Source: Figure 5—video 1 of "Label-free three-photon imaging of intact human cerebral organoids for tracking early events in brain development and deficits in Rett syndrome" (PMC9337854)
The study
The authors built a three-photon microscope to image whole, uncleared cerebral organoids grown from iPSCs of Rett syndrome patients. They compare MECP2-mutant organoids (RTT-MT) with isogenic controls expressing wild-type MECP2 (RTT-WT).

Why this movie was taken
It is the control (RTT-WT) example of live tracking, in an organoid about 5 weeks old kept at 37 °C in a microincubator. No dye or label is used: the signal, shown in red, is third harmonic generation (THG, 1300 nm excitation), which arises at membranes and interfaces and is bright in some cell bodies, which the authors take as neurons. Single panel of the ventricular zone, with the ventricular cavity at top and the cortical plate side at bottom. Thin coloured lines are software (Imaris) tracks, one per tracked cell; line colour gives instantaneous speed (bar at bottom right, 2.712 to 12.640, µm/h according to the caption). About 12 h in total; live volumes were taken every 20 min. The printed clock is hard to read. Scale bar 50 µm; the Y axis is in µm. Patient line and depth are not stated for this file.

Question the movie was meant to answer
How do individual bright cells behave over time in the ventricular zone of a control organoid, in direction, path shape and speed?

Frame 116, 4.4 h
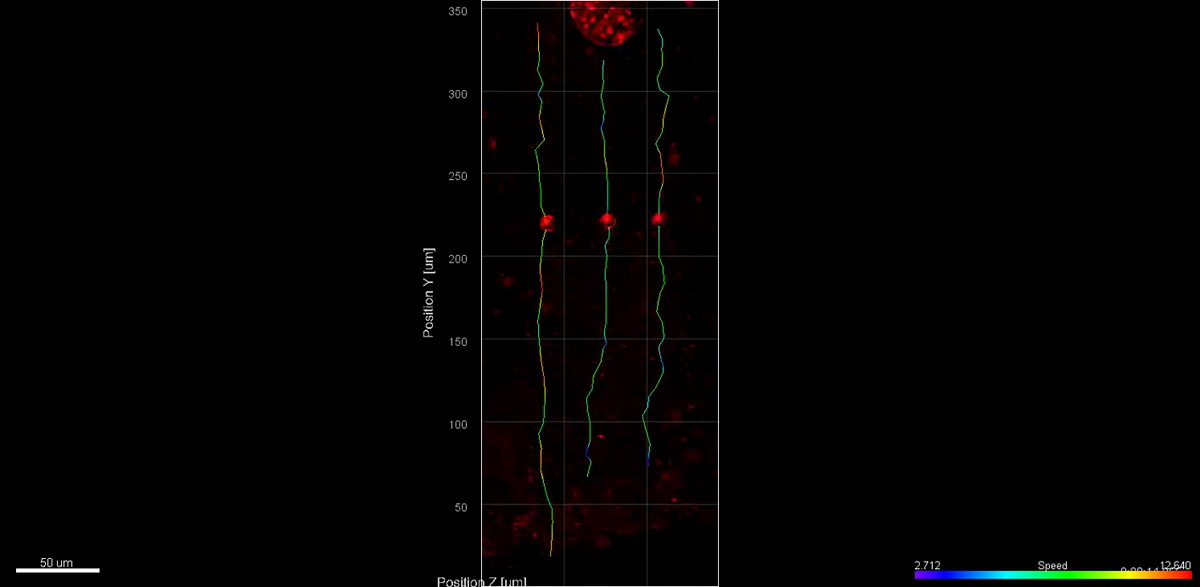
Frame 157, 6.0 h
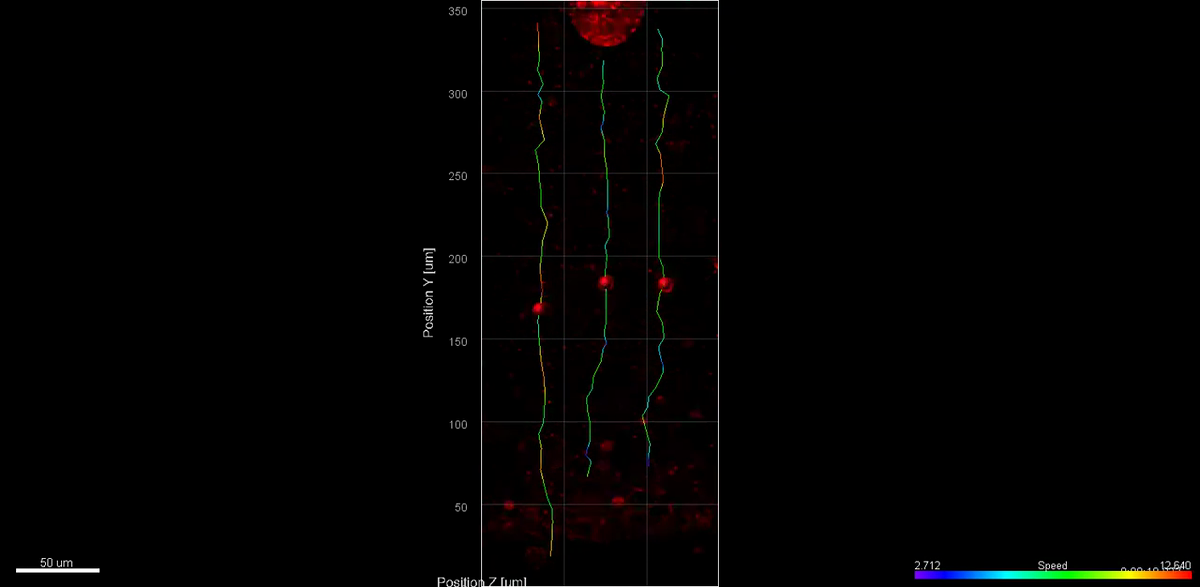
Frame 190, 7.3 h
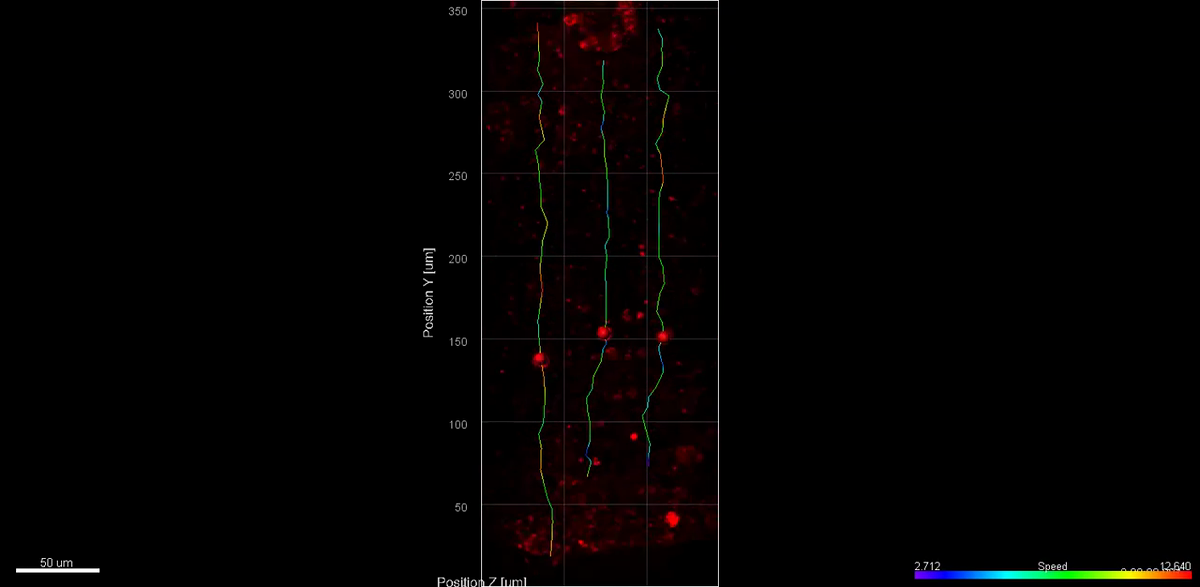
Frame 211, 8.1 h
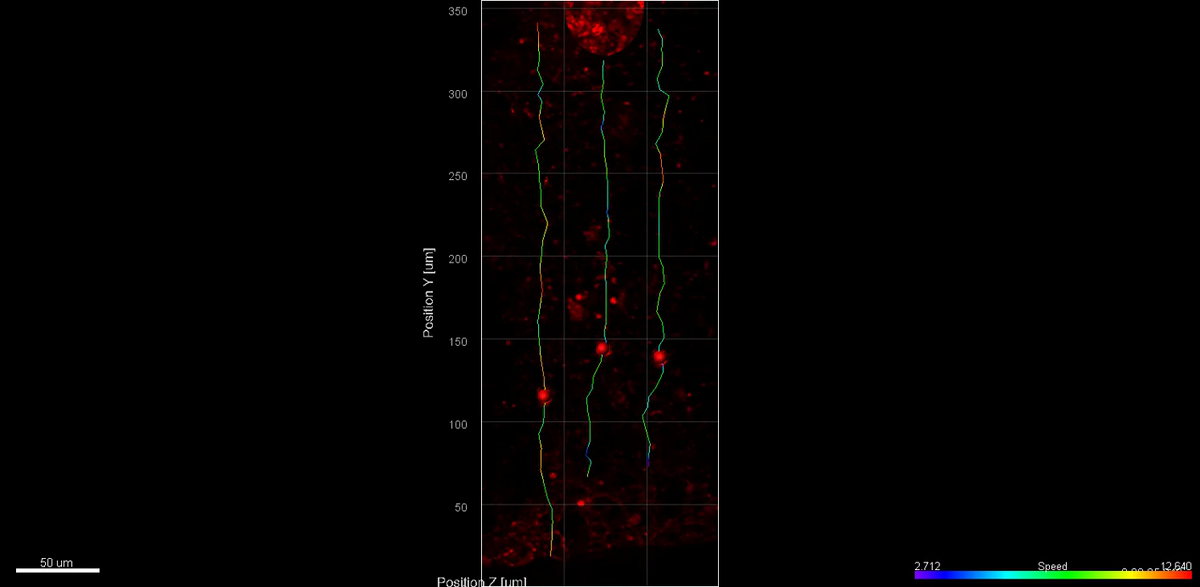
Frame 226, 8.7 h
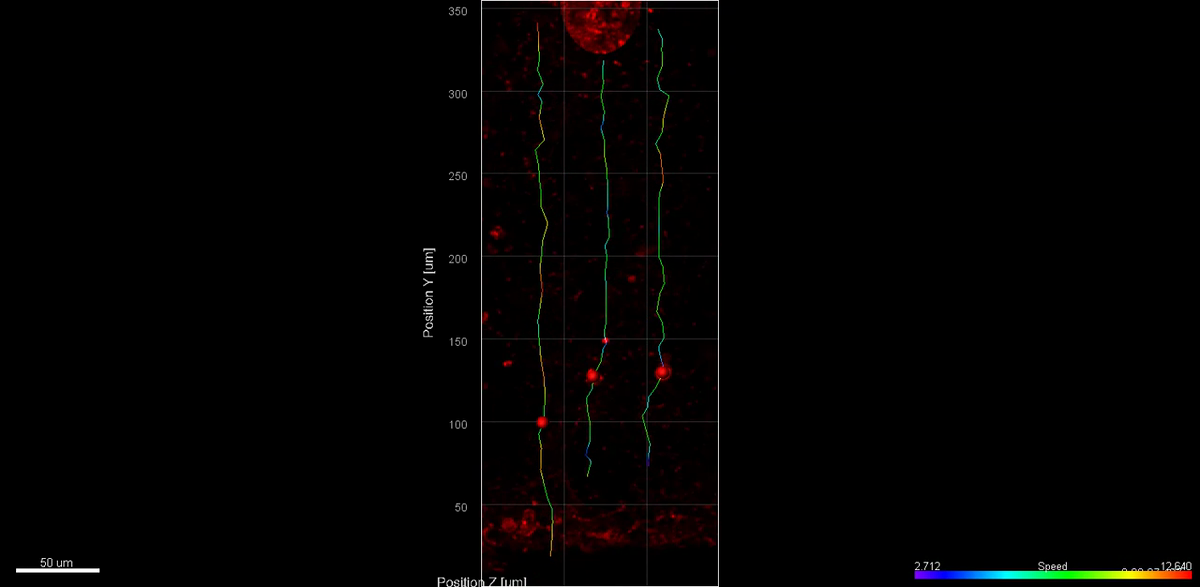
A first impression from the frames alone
Two neighbouring cells, about 30-43 µm apart sideways, stay nearly level for about 7.5 h. SEEN: from 4.4 h to 12.0 h the middle and right cells each advance about 150 µm, yet their positions along the ventricle-to-plate axis stay within about 0-7 µm. I read about 223/223 µm at 4.4 h, 178/178 at 6.5 h, 144/139 at 8.1 h, 120/120 at 8.9 h, 99/103 at 9.8 h, 76/76 at 11.1 h and 66/73 at 12.0 h. Small leads reverse repeatedly. The earlier gap was also fairly stable, about 20 µm to 2.0 h and 14-18 µm to 3.2 h. It then closed over the few intervals that include the right cell's single large step. The left cell meanwhile pulls up to about 50 µm ahead. INFERENCE: the notes stress independent pacing step by step, but independent steps varying by a few µm would be expected to drift apart by more than 10 µm over about 22 intervals. The pair may be coupled by local tissue strain, a shared guidance front, contact through unseen processes or neighbours, or crowding that slows whichever cell leads. Chance and annotator bias remain possible with one pair.

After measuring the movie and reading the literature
Two migrating cells stay level, probably by chance
In one control human brain organoid, one pair of bright cells stays level for over seven hours of migration, but simulated independent cells produce such a pair about a quarter to a half of the time, so it is no good evidence that the cells are coupled.

Bright cells in this control organoid travel from the ventricle toward the cortical plate. The question is whether the middle and right cells, side by side for more than seven hours, are linked.

The pattern is real, in 1 of 3 pairs. Tracking all three cells through 37 volumes, the middle and right cells advance 156 and 149 µm over the last 22 intervals with a gap between -6.5 and +4.9 µm. My tracks reproduce the speeds in Fig 5B (r=0.91 and 0.97).

Evidence against chance comes first. With pair and window fixed, the gap is borderline tight (p=0.05 to 0.11 across nulls), the right cell tends to slow when ahead (p=0.09), and power is low. Local tissue movement, which the coupling claim needs subtracted, could not be measured.

Yet the pair was picked after looking. Three independent cells produce some pair at least this level, in some window, in 25-48% of simulations; a fixed pair does so in 9-19%. The two cells have similar mean steps (7.1 and 6.8 µm) and barely related pacing (r=0.16, p=0.47). Over the whole track no gap is preferred: it stays near 13-20 µm, loses about 10 µm in one large step of the right cell, then settles near zero, as a free random walk would (slope -0.11). Strong correction throughout is unlikely; weak correction, or correction that starts only once cells are level, remains possible. A common speed profile by position explains only 1.3% of step variance here (p=0.54).

In the one other live movie, a mutant, 1 of 3 pairs keeps a steady but not level gap for 12 h; p weakens from 0.015 to 0.10 when slow trends are kept.

One lead remains. Across both films 4 of 4 adjacent pairs correlate in radial steps and 0 of 2 outer pairs do. It is post hoc, rests on six cells, partly on one shared slow interval, and varies between halves; the nominated pair is the weakest of the four. Its cause is untested.

The paper shows the near-level positions in Fig 5A and speeds in Fig 5B without comment, and Fig 2 supplement 4A shows other neighbours holding formation. Collective effects on radial migration are already proposed; my limited searches found no paired-step measurement. Independent cells of similar speed is the preferred reading.

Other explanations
(1) Weak short-range shared pacing (local strain, crowding, common substrate): about 12%. For: 4 of 4 adjacent pairs in two movies correlate positively in radial step (0.30, 0.16, 0.19, 0.51), the 2 outer pairs do not (-0.06, 0.05); joint circular shift p<0.001 for the adjacent mean, 0.018 for adjacent minus outer; lag 0 gives 0.29, lag 1 0.10. Against: post hoc; six cells; without one shared slow interval control left-middle is 0.16 and pooled p=0.008; without the strongest mutant pair r=0.21, p=0.009; differenced steps p=0.026; halves disagree (control left-middle 0.50 then 0.02; mutant left-middle -0.20 then 0.44); lateral steps show no positive link; the nominated pair is the weakest of the four. (2) Common speed profile by position: about 8%. Against in the control: a shared quadratic profile explains 1.3% of step variance (p=0.54), and middle and right slow trends are anticorrelated (-0.59). For elsewhere: 14% in the mutant film (no p computed), where the pair's r falls from 0.51 to 0.32 after its removal; neighbours in Fig 2 supplement 4A keep formation. (3) Whole-field drift or jitter: under 3%; it should move all pairs, yet left-right r=-0.06. Tissue displacement is effectively unmeasured: background match was poor (median NCC 0.19) although a synthetic 7 px shift was recovered. (4) Annotator or display effect: about 2%; cells sit on their tracks, but the field was selected.

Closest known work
PMC9337854 (source; selected passages read, figures viewed) is nearest: same cells, positions and speeds plotted; no pair coupling tested. PMC10939316 (opened, passages read): mouse radial migration by MADM time-lapse at 15 min; it subtracts locally coherent tissue drift and models forces, and shows tissue-wide effects, but passages read do not measure step coupling of neighbours. PMC7545535 (opened, passages read): review proposing collective and neighbour effects, including passive push or pull, as hypotheses. PMC7075903 (opening only): velocity correlations over many cell lengths in epithelial sheets. PMC8074972 (opening only): short-range velocity correlations need not mean short-range interaction. Left as new: only a post hoc weak correlation of adjacent radial steps in six cells.

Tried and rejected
Shuffles, bootstrap, circular shifts, leader-slows test, reversion slope, power simulations, lags, lateral steps, leave-out and rank checks, pair-and-window selection null, position profile. Background displacement was unreliable and is not used as evidence. Needed but not possible: subtraction of local tissue motion, depth separation of the cells, and the roughly 200 exported tracks per genotype. A shared leftward veer of middle and right near 145-105 µm was noticed, but that pair's lateral steps are not positively correlated (r=-0.30). f116 is volume 14, about 4.7 h if volumes are 20 min apart; this does not alter the result. The on-screen 2.712-12.640 bar fits µm per 20-min interval rather than µm/h.

